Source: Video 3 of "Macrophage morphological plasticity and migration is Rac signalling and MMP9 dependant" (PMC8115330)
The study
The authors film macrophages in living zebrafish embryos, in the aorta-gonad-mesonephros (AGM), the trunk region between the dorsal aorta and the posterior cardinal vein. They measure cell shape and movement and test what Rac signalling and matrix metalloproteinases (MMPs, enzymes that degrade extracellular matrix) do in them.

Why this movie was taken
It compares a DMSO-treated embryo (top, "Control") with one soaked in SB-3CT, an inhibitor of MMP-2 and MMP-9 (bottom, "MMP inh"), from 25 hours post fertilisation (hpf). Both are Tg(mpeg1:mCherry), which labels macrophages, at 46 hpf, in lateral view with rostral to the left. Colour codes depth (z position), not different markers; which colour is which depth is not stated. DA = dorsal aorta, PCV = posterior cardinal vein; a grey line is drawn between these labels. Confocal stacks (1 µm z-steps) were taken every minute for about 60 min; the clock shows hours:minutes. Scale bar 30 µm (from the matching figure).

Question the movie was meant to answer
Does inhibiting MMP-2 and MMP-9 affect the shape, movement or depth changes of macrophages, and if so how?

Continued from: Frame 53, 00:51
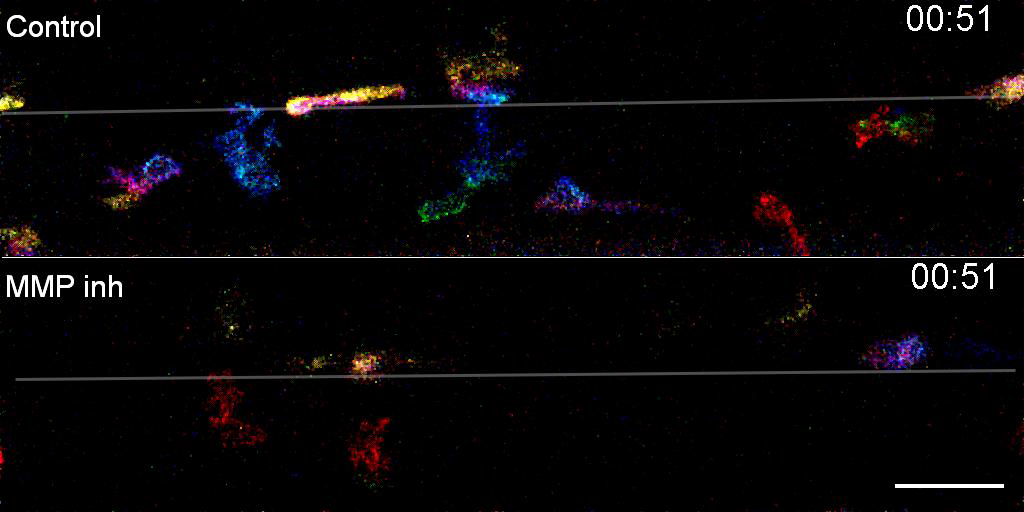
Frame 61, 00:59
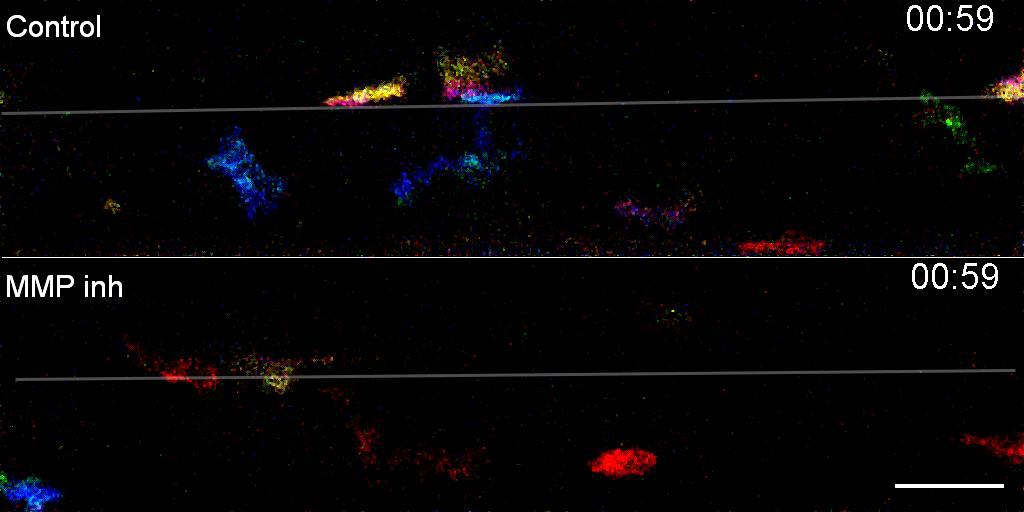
A treated macrophage repeats the run-then-brake pattern. A compact cell beside the boundary moves about 50 µm rostrally from 00:52 to 00:54, most of it in one minute, then slows and goes some 22 µm toward the vein while its depth code sweeps progressively by 00:56. The cells near the boundary do not follow, so this is real depth movement, probably around the curved vein wall, perhaps starting with a push from flow.

Other treated cells stretch: one crosses the boundary and reaches about 37 µm before shortening, and the rounded vein-side cell extends a faint caudal arm of roughly 30 µm. Long shapes are therefore rarer with SB-3CT, not abolished.

Control macrophages complete slow mesenchymal steps. The thin-armed cell draws its body about 20 µm caudally into its process, and the rod releases its rostral end while its caudal end holds. The third cell keeps its column across the boundary but withdraws its vein-side arm and builds a new rostral one of about 20 µm. The most rostral cell dwindles to a speck, probably leaving the imaged depth.

Overall, SB-3CT is compatible with rounder, sometimes faster macrophages that still change depth, but one embryo per condition cannot establish the effect.

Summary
Macrophages patrol the AGM, a narrow matrix-filled space between the aorta and vein, by pushing out a front, gripping and retracting the rear. Control cells mostly used this slowly, with long arms. At 00:00–00:07 several branched and redirected processes while their bodies barely moved. By 00:35 the aortic-side cell had extended its rostral arm and withdrawn its caudal end, advancing about 2 µm/min; from 00:45 another cell's arm crossed the boundary to meet or overlap it; and at 00:51–00:59 a third drew its body about 20 µm into its process. Such protrusion, probable adhesion and contraction fit mesenchymal migration.

In the SB-3CT embryo, compact cells often advanced behind short lobes (00:03–00:07, 00:19–00:22), resembling amoeboid migration, and changed depth independently of neighbours. Some made sudden rostral runs and then braked (00:11–00:15, 00:24–00:25, 00:52–00:56), where venous flow may have helped. The treated state was not fixed: the boundary cell was ragged at 00:00, round by 00:07, then lobed by 00:19, and long, thin shapes appeared by 00:33 and 00:59.

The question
Answered for these two embryos, not for the drug in general. With MMP-2/9 inhibited, macrophages kept moving. Their outlines were more compact throughout: a typical treated outline filled about 0.9 of the smallest convex shape around it, against about 0.75 in controls. Vein-side treated cells moved a median of about 2.3–2.6 µm/min against 1.3, and exceeded 5 µm/min in about a quarter to a third of steps against 3–5%. This fits a shift toward a rounder, amoeboid-like mode that needs less proteolysis. The control sphere at 00:00 and the stretched treated cells at 00:33 and 00:59 show overlap, and the fastest steps may owe something to flow. The authors' legend also reports faster, rounder cells partly in the bloodstream, and fewer depth changes. Fewer depth changes are not evident here: the typical minute-to-minute shift in depth code was similar, and large shifts were commoner in treated vein-side cells (about 10–12% of steps against 1–2%). That comparison is weak, because a branched cell can move its arms in depth without shifting its average, and overlapping cells can mimic a shift. The sample is one embryo per condition; SB-3CT is described as selective for MMP-2 and MMP-9 (PMC3500265), but this movie does not test its specificity.

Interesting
First, treated cells run rostrally, then brake (00:11–00:15, 00:52–00:56). A step of 40 µm in a minute is too fast for usual crawling yet far slower than embryonic venous blood, at hundreds of micrometres per second (PMC6294260), so these cells may roll, slip or be briefly carried and caught; in other larvae leukocytes entering the cardinal vein rounded up, and rolling was seen (PMC7604347). Speed could partly reflect location rather than migration mode. Confidence is moderate that the runs are real, but low on mechanism. Faster imaging with a vessel reporter, before and after briefly stopping the heart, would test this.

Second, the spherical control macrophage at 00:00 becomes notched and is replaced by two similar bodies by 00:19. Division is possible, but the later apparent rejoining makes two overlapping cells equally plausible; confidence is low. A nuclear histone reporter, imaged with photoconverted single cells, would decide.

Third, treated macrophages alternate between round and extended shapes within minutes, so SB-3CT may bias switching rather than remove protrusion. Confidence is moderate, limited by overlap and by signal that fades in both embryos. Mosaic membrane and actin labelling could measure how long each state lasts, with Rac activity imaged alongside and MMP-2/9 mutants checking drug specificity.

